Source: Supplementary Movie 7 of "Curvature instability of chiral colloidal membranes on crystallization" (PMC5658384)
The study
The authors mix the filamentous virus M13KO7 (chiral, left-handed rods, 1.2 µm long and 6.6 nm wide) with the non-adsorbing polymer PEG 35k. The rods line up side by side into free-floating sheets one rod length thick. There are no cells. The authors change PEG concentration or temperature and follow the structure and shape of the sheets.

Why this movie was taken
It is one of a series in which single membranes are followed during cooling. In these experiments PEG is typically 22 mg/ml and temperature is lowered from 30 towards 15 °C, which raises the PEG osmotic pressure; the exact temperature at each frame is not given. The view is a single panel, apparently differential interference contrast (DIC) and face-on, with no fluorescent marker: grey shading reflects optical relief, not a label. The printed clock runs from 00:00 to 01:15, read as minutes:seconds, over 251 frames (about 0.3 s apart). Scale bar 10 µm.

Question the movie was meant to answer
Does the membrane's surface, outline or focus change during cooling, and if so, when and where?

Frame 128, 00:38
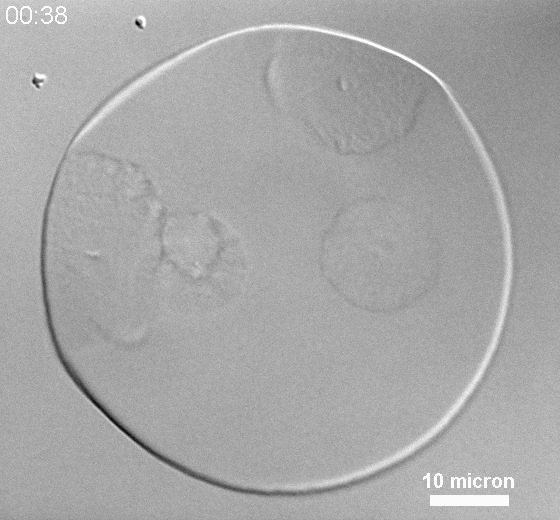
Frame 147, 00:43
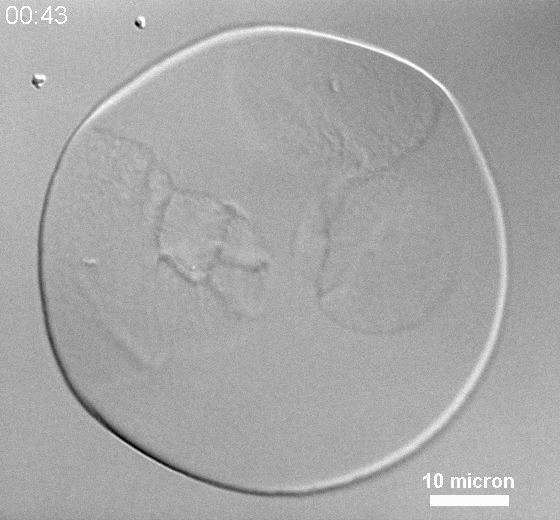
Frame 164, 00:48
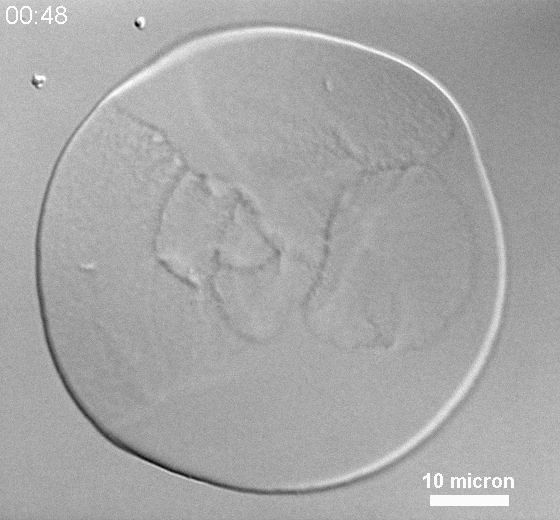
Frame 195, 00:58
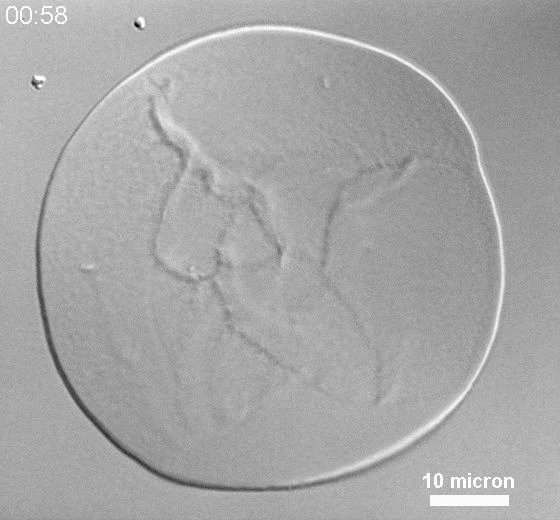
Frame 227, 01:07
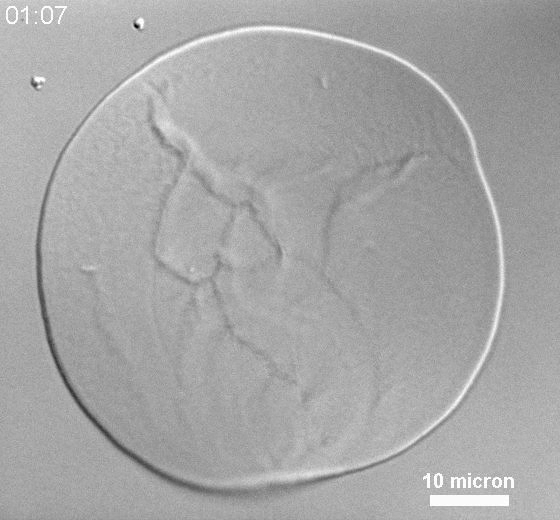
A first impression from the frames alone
Fluid rim sectors change appearance in opposite ways at the same time, suggesting a transient saddle-like bend of the unconverted membrane. Seen: between about frames 115 and 165 the upper-left and right fluid edges become broad and soft. Over the same period the lower-left fluid edge becomes thinner and darker and gains a bright inner fringe. Each sector returns towards a normal edge once the front passes. The lower edge repeats the softening near frames 215-229 and recovers only partly. Established knowledge: uniform focus drift would move all edges the same way along the optical axis, and chiral rod membranes can favour saddle-shaped deformation. Inference: the shrinking fluid remainder may warp with some edges rising and others dipping while the solid stays flatter. A change in twist or tilt at the fluid edge is the main alternative.

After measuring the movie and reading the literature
Solidifying membrane's fluid edge changes before the front
As a virus-rod sheet solidifies, parts of its still-fluid edge change their look before the solid reaches them, but the opposite looks on two sides are partly what a shared focus shift would give, so a saddle shape is not shown.

The missing test comes first: there is no height map, so neither a saddle nor any bend is proved.

A sheet of chiral virus rods solidifies from several nuclei. The first reader saw some fluid edges soften and another sharpen, and suggested a saddle. The edge changes are real: 3 of 4 named sectors changed strongly and the right edge only weakly. Upper-left width rose from 4.0 to 8.0 px and fell to 3.5. Lower-left deepened from -94 to -152 levels and narrowed from 6.5 to 4.5 px. The bottom sharpened, then widened to 10.8 px. The lower-left band moved 50 degrees along the rim, 5.4-7.8 um ahead of a broadened spot that I take as the front contact; I did not segment that contact separately, and measured the lead in one sector only. The bright fringe lies outside the rim, not inside.

Moving or growing rim broadening also appears in 3 of 3 other face-on growth movies tracked (4, 5, 6). It persists in part of Movies 4 and 6, and no opposite pair there is as strong. Recovery in Movie 7 is itself incomplete.

Opposite looks need not mean opposite heights. Before the front reached the rim, shared changes widened upper-left, top, right and lower-right while thinning both lower-left sectors. This mode's signs match 80-84% of tested active angles during the event, though angles are correlated and amplitude agreement is modest. In Movie 10 refocusing, 6 of 7 dark sectors thinned and 4 of 5 bright ones widened.

Several results go against a tidy account. Three other dark sectors in Movie 7 widened with the bright ones. The lower-left outer fringe rose where the pre-front mode predicts a fall. Outside specks show focus drift during the event, and the left rim used as control had narrowed. Movie 10's refocusing overlaps its transition, so it gives no clean achiral control.

The best reading is local bending or tilting of the fluid margin near the front, with a change in edge twist as the main rival. Cause, direction and any role of chirality are untested.

The paper reports buckling, an out-of-focus edge and confocal shapes of finished solids, and places global buckling after the front reaches the boundary. I found no account of the fluid rim ahead of the front. Nearest separate work, PMC11043355, shows growing lipid crystals pushing curvature into surrounding fluid. What remains new is the place and timing at a free edge. Confocal stacks during cooling would decide.

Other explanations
1. Edge twist or rod tilt changes without height change (about 0.17). For: edge rods are tilted and stay mobile (paper); lower-left integrated contrast rose 644 to 836. Against: broadening up to 6.6 px, about 0.9 um, outer fringes and outline flattening look geometric. DIC alone cannot exclude it.
2. Transient saddle, edges displaced opposite ways (about 0.12). For: the lower-left fringe has the wrong sign for a shared shift; the bottom sharpens then broadens; the single-nucleus solid has two raised lobes (Fig. 3c). Against: FWHM signs fit a shared shift; bottom order also fits one-way passage through focus; no measured up-down-up-down order; no equally strong opposite pair in 3 of 3 other growth movies.
3. Global focus drift alone (about 0.05). For: outside specks changed with partial rebound near f175, and the left rim narrowed. Against: travelling bands limited to sectors. Drift does contribute.
4. Tracking or display artefact (about 0.01): visible in raw crops.

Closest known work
PMC5658384 (source, opened): same movies; curvature instability, out-of-focus edge and curved finished solids. Left over: timing and place of rim changes before local conversion, with no height.
PMC11043355 (opened by passages): nearest separate paper. 2D crystals in fluid lipid vesicles push Gaussian curvature into the fluid just outside the solid. Same: solid resists Gaussian curvature and fluid takes it. Differs: closed lipid vesicles under tension, no free edge, no chirality, no travelling rim band.
Seen in search only, not opened: PMC11358708 (solid inclusions in bending fluid membranes); PMC4927585 (filamentous phage review).
The other searches showed no report of this rim band; the search covers only open titles and abstracts.

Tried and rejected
Premise that uniform focus makes all rims look alike: rejected for these sectors. My own simpler rule, bright rims widen and dark rims thin: narrowed, since only 2 of 5 dark sectors in Movie 7 did so before the front. Bright fringe inside the rim: it is outside. Global drift alone: does not give travelling bands. Bottom sharpening then broadening as proof of height reversal: ambiguous. Return to a normal edge as a rule: fails in Movies 4 and 6 and is incomplete in Movie 7. First Movie 5 track failed at the top, redone. Movie 10 as a flat negative control: refocusing overlaps its transition. Sign comparison between movies: baseline focus differs.

